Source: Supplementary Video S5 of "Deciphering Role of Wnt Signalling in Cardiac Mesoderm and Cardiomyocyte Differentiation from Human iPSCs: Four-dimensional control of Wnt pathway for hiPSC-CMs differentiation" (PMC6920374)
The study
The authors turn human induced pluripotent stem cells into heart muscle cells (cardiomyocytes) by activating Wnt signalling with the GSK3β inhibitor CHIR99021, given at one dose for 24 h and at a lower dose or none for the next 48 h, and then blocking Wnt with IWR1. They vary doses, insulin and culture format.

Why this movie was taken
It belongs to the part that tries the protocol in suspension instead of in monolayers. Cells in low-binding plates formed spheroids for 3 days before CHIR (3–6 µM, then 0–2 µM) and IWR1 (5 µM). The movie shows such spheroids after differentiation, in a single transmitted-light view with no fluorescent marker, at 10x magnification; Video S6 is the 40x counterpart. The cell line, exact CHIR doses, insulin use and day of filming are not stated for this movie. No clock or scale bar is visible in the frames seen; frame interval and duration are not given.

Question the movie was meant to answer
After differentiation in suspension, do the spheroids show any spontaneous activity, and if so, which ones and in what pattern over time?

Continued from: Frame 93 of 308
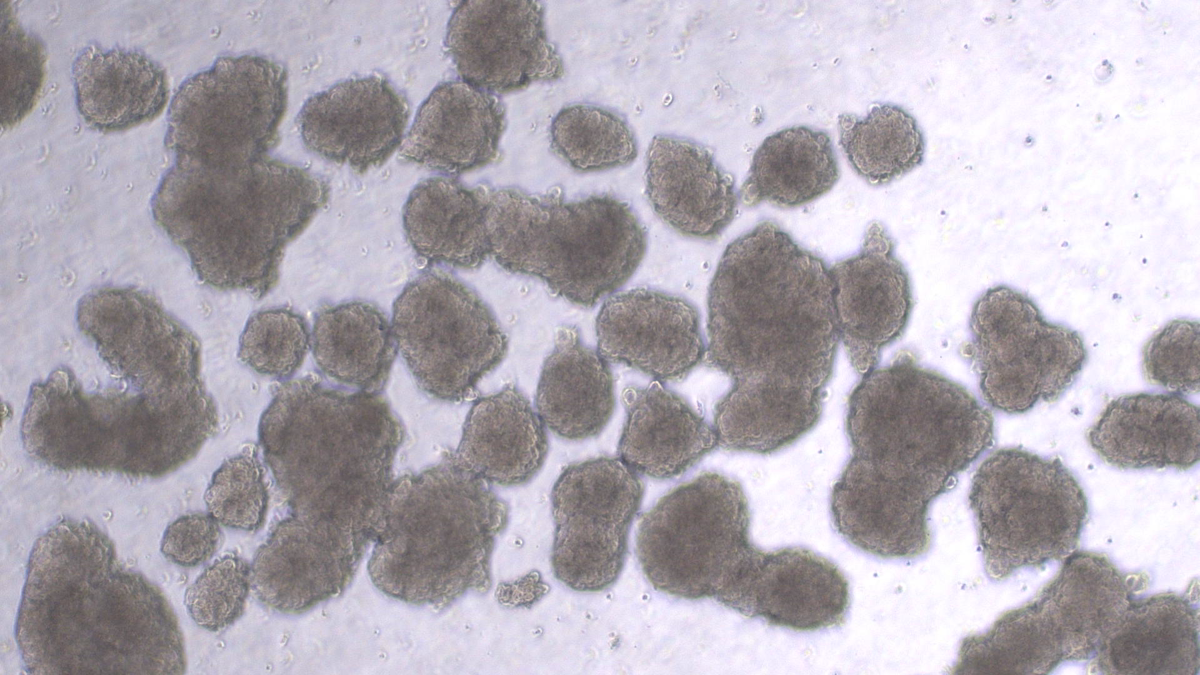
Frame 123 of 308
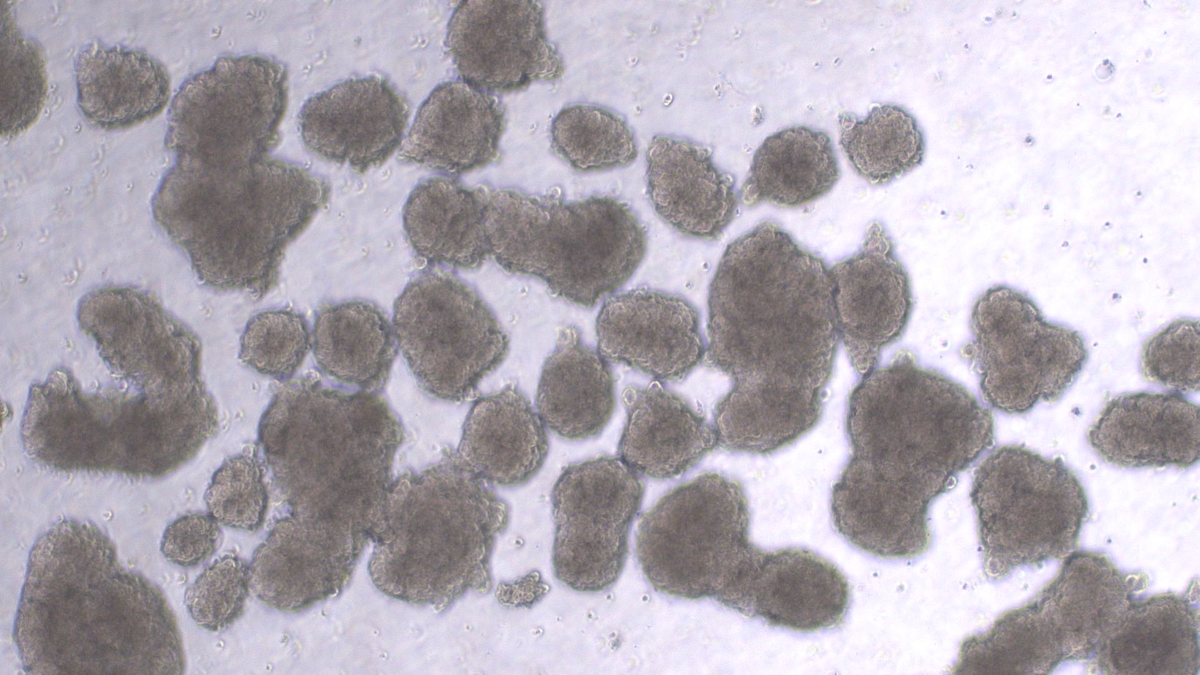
The last contractions of this round end and the culture falls into a lull. The central mass and the spheroids joined to it hold their shortened shape to about frame 109 and relax by 120. The oval spheroid and the larger single spheroid beyond the tall fused body have also let go by then. The rounded spheroid beside the two-lobed body starts to shorten at about frame 110, and a large body below the curved one contracts near 115, so the quiet is never complete.

The curved aggregate keeps its cleft open throughout, close to the shape it reached after its last relaxation. Holding one shape suggests that this is the tissue's slack length, with little cross-bridge tension. The two-lobed neighbour, the dumbbell and the elongated body rest too.

In iPSC-derived cardiomyocytes generally, such pauses last until pacemaker currents bring the membrane back to threshold. Here few images are now missing, so the rest looks longer than earlier ones mainly because the file samples it more densely. A lull shared by separate bodies need not mean a common pacemaker, since independent rhythms sometimes rest together.

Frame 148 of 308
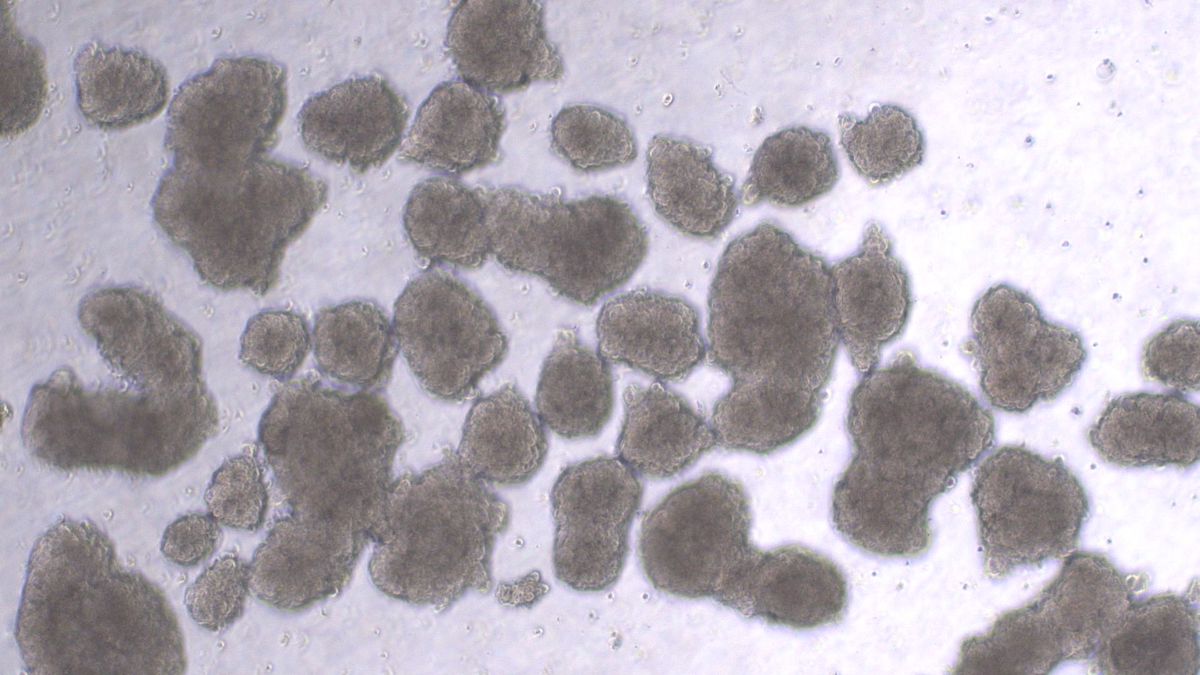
A new round of contractions gathers here. The tall fused body near the centre and the spheroid attached to it shorten together from about frame 130, and the triangular spheroid beside them does so too. The dumbbell's ends draw together from frame 141, then the two-lobed and elongated aggregates begin at about 144. The two-lobed body's upper lobe starts to swing over and the elongated body begins to bend, each as in its earlier beats.

The curved aggregate contracts last, at about frame 146: its lower arm lifts into the cleft, filling the notch, and the knobbly tip stands out less. The same cells moving again after a pause fits one coupled group of cardiomyocytes being re-excited. Its interval since the last onset is about 82 camera frames, close to the earlier 80 and 77, so the rest was not unusually long.

Four large, visibly unconnected bodies contracting close together could suggest a common drive. Their earlier intervals differ, about 80 for the curved body, over 100 for the elongated one and over 120 for the two-lobed one, so the overlap is probably coincidence between independent rhythms.

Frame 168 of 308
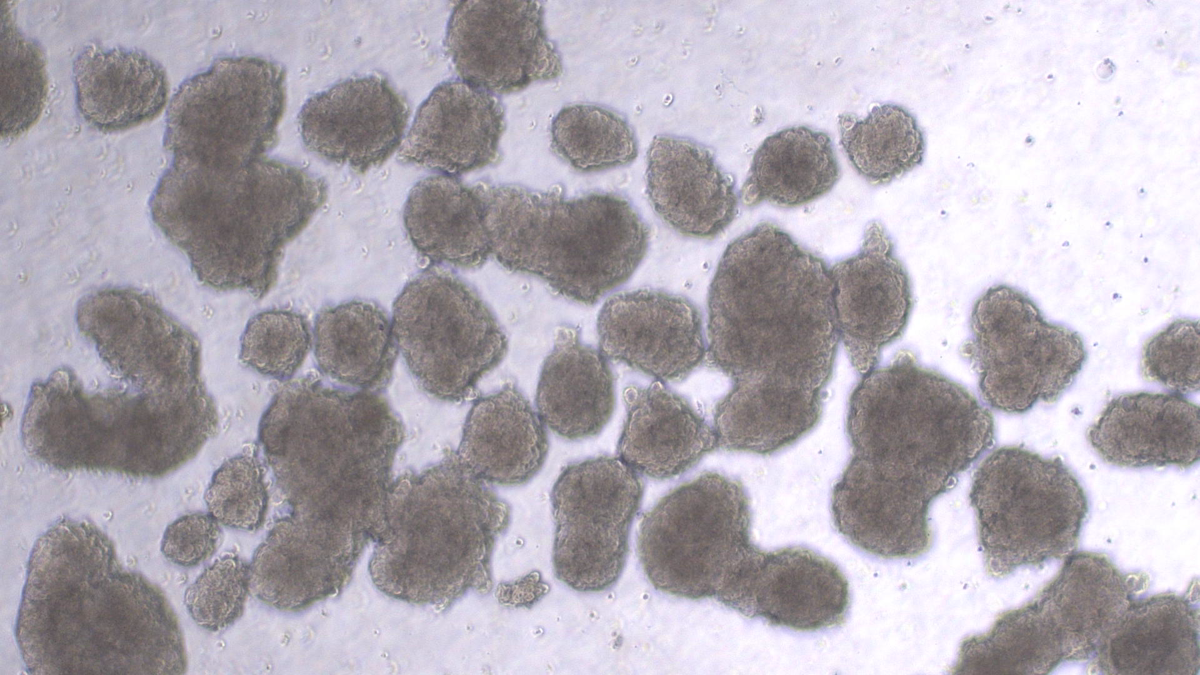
The culture is at the height of this round, with some bodies reaching full contraction as others release. The two-lobed aggregate completes its shortening, pointed lobe drawn back and upper lobe swung over, and the elongated body stays bent, so both are near their peak and only begin to let go at the end. The oval spheroid starts a new contraction near frame 158, and the larger single spheroid beyond the tall fused body follows.

The curved aggregate holds its bulge to about frame 163, then its lower arm sinks and the notch is reopening by frame 168. Its contraction thus ends while the two-lobed and elongated bodies are still shortened. The dumbbell's ends also move apart, and the tall fused body and its attached spheroid have already relaxed. Bodies that began at nearly the same moment end at different times, which suggests that they differ in how long their calcium signals or cross-bridge activity last, or in how readily their tissue recoils.

The curved body returns toward the same form as before, so its elasticity restores its shape without lasting deformation.

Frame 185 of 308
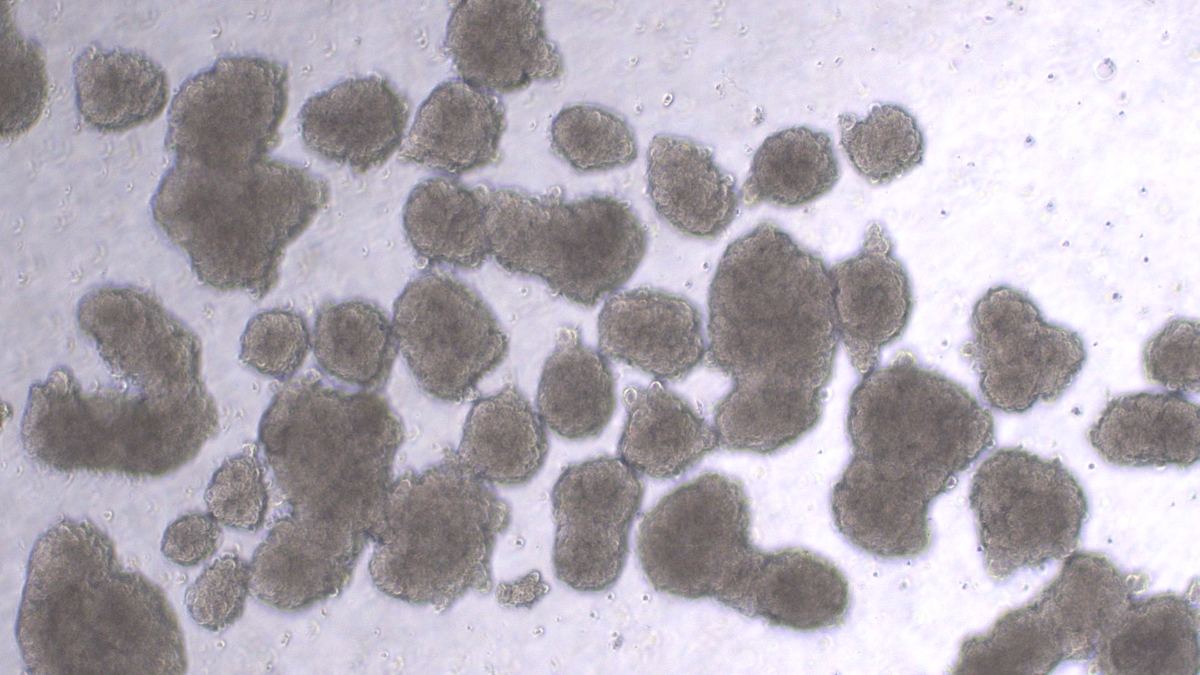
The elongated aggregate above the centre relaxes here, completing the contraction that it held into this interval. From about frame 171 its middle and thick end move back down from the bent position: the upper rim draws inward, the saddle beside the middle segment deepens and the lower rim edges outward. Its attached spheroid moves much less, so the active muscle probably lies in the middle and thick part. This is recoil to the resting shape, following a sharper bend in the opposite direction, and slow rolling would not reproduce the same bend and return beat after beat.

The two-lobed aggregate relaxes over the same frames, its pointed lobe moving outward and its upper lobe swinging back, and is near rest by frame 184. Its return is slower than the curved body's, which finished by about 172.

The oval spheroid also lets go near the end, while the larger single spheroid beyond the tall fused body is at its peak. With these events overlapping only in part, each body keeps its own timing. The curved aggregate rests with its cleft open.

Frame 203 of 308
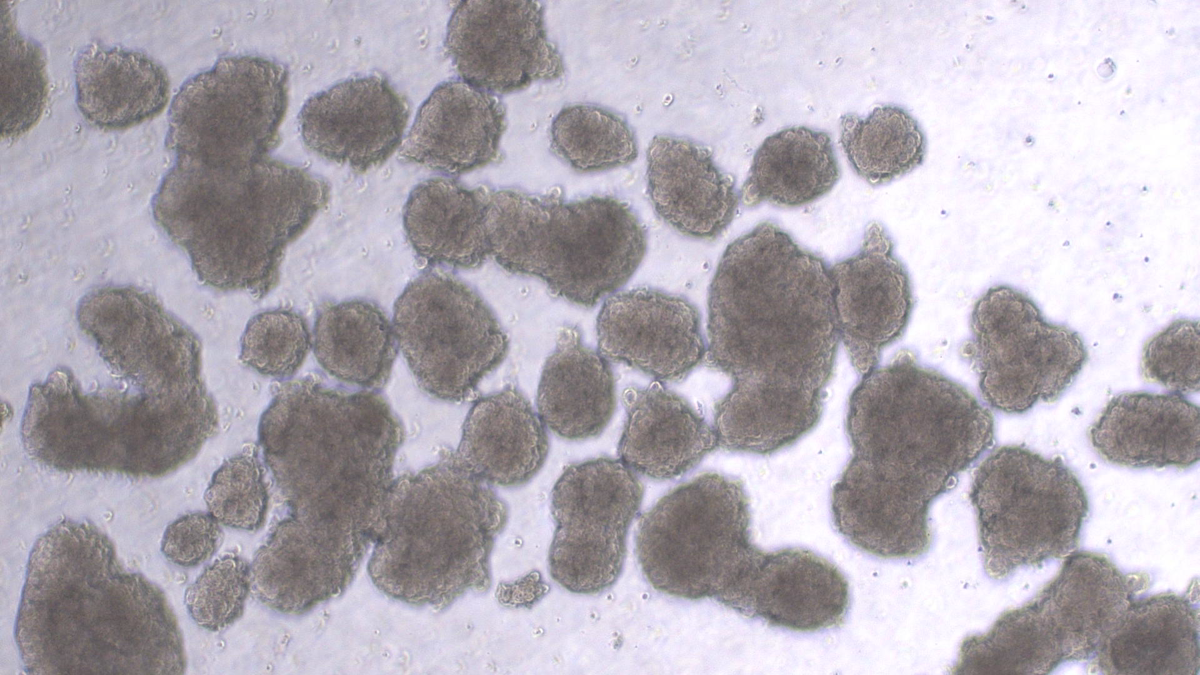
The large central mass contracts at about frame 189 while the best-watched bodies rest. Its lower lobe, the spheroid pressed against it and a small spheroid touching it shorten within a frame or two and hold their shape to the end. This is their fourth contraction in step, although the intervals vary, about 93, 121 and 109 camera frames. Shared irregularity is stronger evidence of coupling than a shared average rate, because independent pacemakers would not lengthen and shorten their intervals together. The coupling could be electrical through gap junctions, or the strongest member could pull its neighbours.

A short two-lobed body beside the dumbbell also contracts from about frame 192, and the outermost spheroid of the row above the tall fused body from 191.

The curved body keeps its cleft open, and the dumbbell, two-lobed and elongated bodies keep their outlines. This fits cardiac tissue that has let go of its cross-bridges and stays at its slack length until its pacemaking cells next reach threshold. The elongated body's shape here is its resting one.

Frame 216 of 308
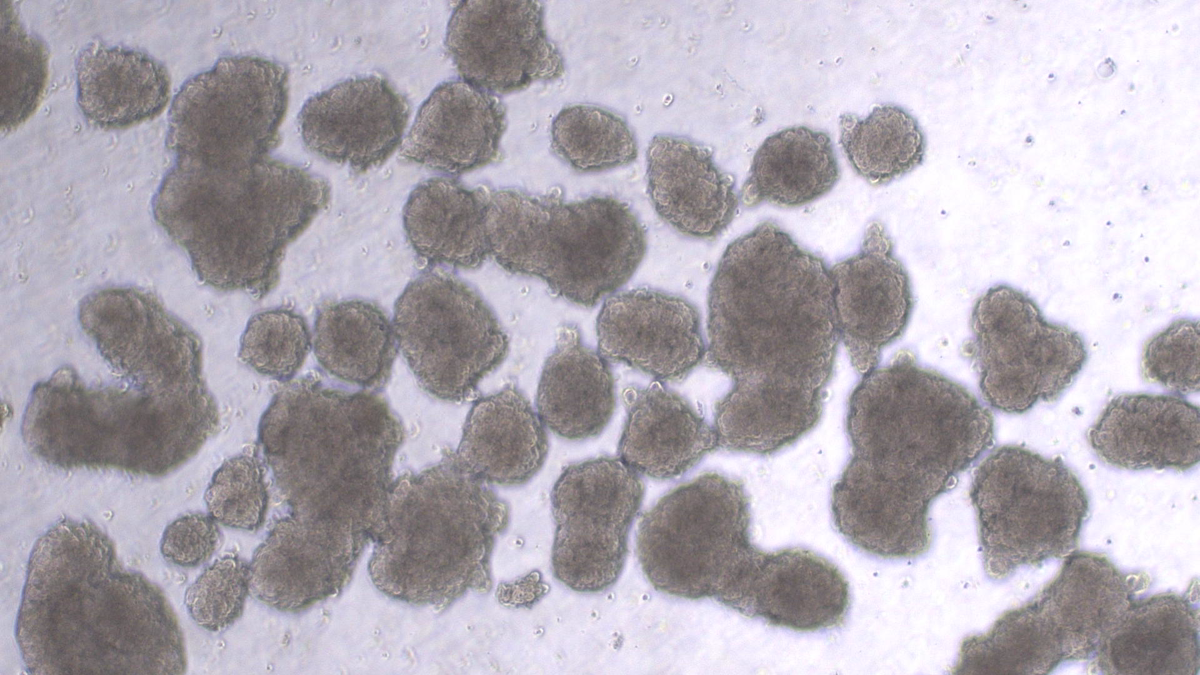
The curved aggregate contracts again from about frame 213. Its cells hold the slack shape until then; the lower arm lifts and fills the notch, the knobbly tip tucks in and the upper tip draws slightly inward. The same bend moving in the same way points to one connected group of cardiomyocytes being re-excited. Counting missing images, the interval is about 78 camera frames, after 80, 77 and 82, so this pacemaker is regular to within a few per cent. That is what a well-coupled tissue with a stable leading site would show.

As it begins, the central mass and its joined spheroids finish their contraction, relaxing from about frame 208, and the short two-lobed body beside the dumbbell lets go as well. These bodies therefore overlap with the curved one only in passing.

The three-lobed body beyond the tall fused one starts to shorten at the very end. The two-lobed neighbour and the elongated aggregate stay at rest, with the pointed lobe extended and the long axis unbent.

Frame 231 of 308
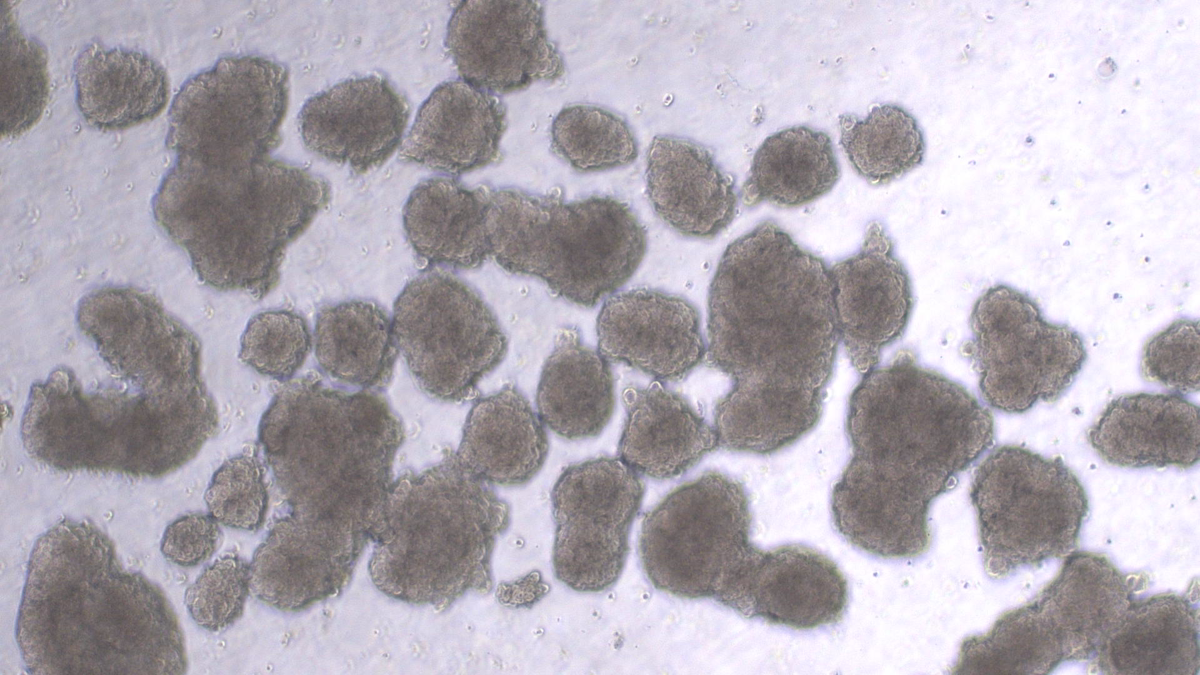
The curved aggregate relaxes here, completing another cycle. Its cells hold the contracted shape to about frame 227; then the lower arm sinks, the notch reopens, the knobbly tip stands clear, and the upper arm's tip shifts slightly outward. The return to almost the same open form suggests that passive elasticity of matrix and cell junctions resets the tissue once calcium falls and cross-bridges detach, with no lasting deformation from cycle to cycle. Counting missing images, the shortened phase lasts about as long as in its earlier beats.

As it lets go, the dumbbell contracts: from frame 227 both ends draw together, as in its earlier beats. It contracts as the curved body relaxes, whereas their previous contractions overlapped almost fully. This shifting relation is what two pacemakers with different periods produce, about 80 camera frames against 90 to 100.

The three-lobed body contracts and relaxes within the interval, and the oval spheroid begins to shorten near frame 228. The two-lobed neighbour shows no contraction and stays at its extended, resting shape.

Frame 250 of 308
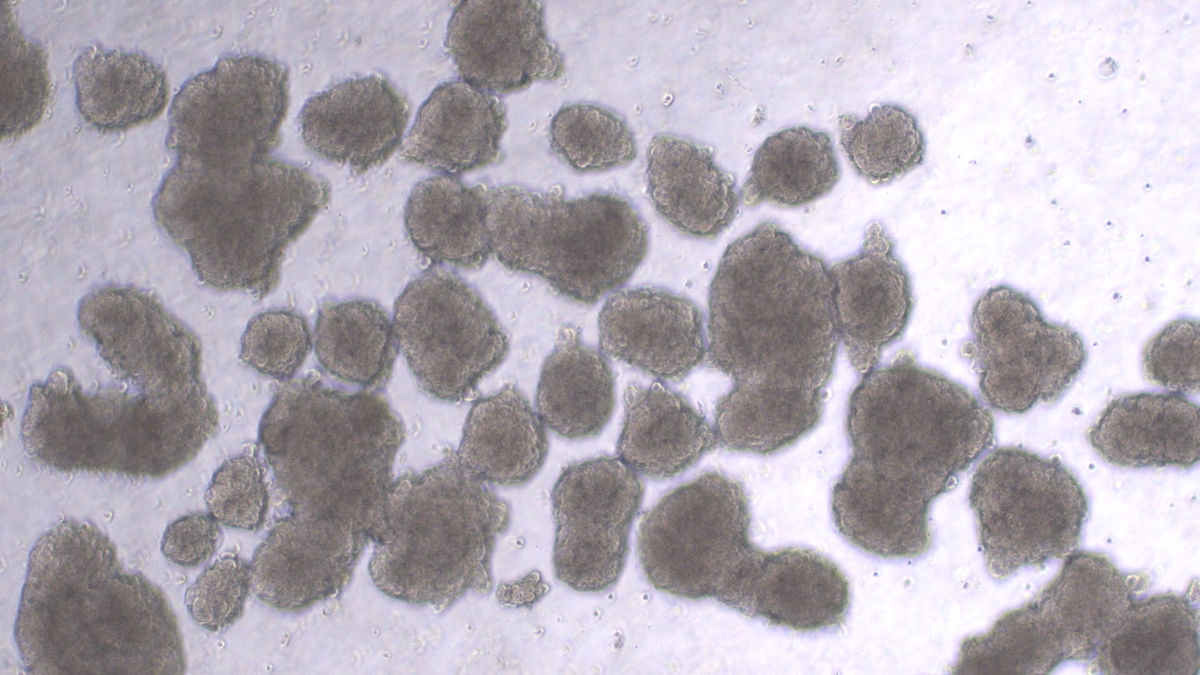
The elongated aggregate contracts again here, about 111 camera frames after its last onset. From frame 233 its middle and thick end bend toward the upper side: the lower rim draws inward and the upper rim edges outward, and the shape is reached by about 246 and held. This is the same deformation as in its previous beats, and the spheroid fused to its other end moves much less. Recurrence at similar intervals, about 101, 108 and 111, fits paced muscle and not rolling or settling.

In the same interval the dumbbell's two ends move apart from about frame 237, as relaxing cardiac tissue would, and the oval spheroid lets go near 245. The larger single spheroid beyond the tall fused body and the triangular one contract from about frame 240.

The curved aggregate keeps its cleft open and notch clear, resting after its last cycle, and the two-lobed body stays extended. Contraction in some bodies while the fastest large one rests again favours local pacemakers over a shared rhythm.

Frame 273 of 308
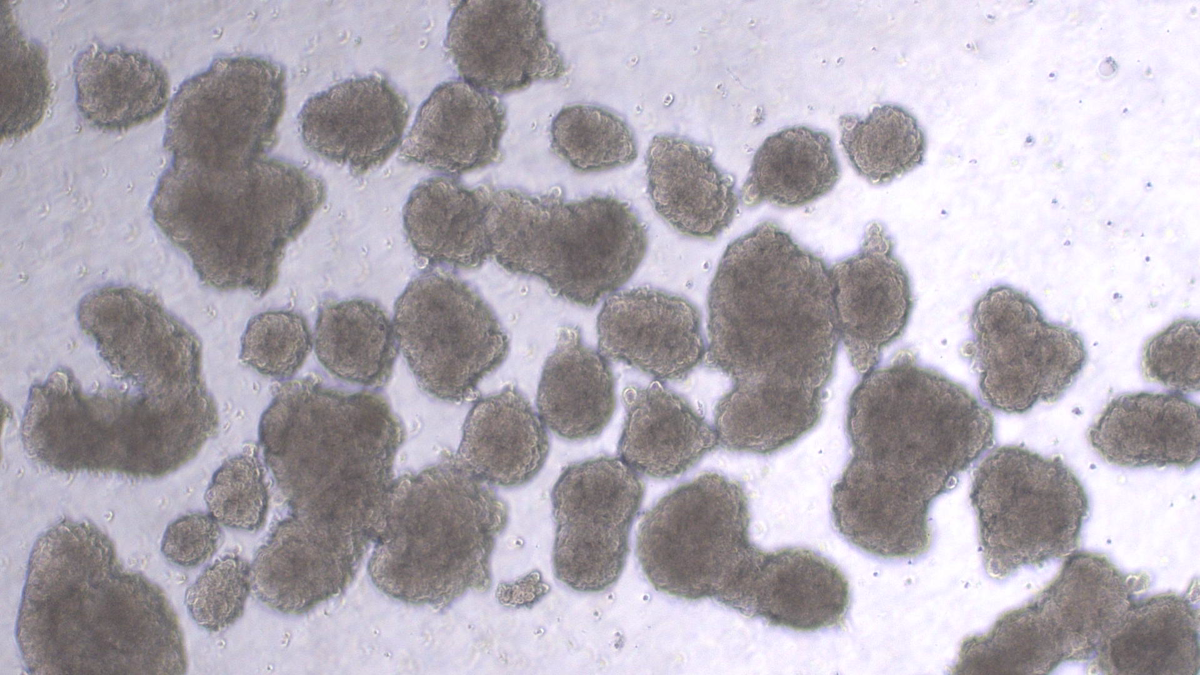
The two-lobed aggregate contracts here, for the first time in about 146 camera frames. From frame 264 its upper lobe and outer flank swing over, the pointed lobe draws back and the lower tip rises slightly, matching its earlier beats closely. Its intervals of about 133, 123 and 146 make it slower and less regular than the curved body, as if its leading pacemaker were less stable or excitation sometimes took longer to recruit it.

The elongated aggregate lets go over the same frames. From about frame 255 its upper rim draws inward, the saddle beside the middle segment deepens and the lower rim edges outward as it recoils to its resting shape. One body shortens as the other relaxes, so neither drives the other.

The large central mass and the spheroids joined to it begin another shared contraction near frame 267, and the triangular spheroid and the larger single one farther out relax. The curved aggregate keeps its cleft open and the dumbbell holds its length, both resting between beats.

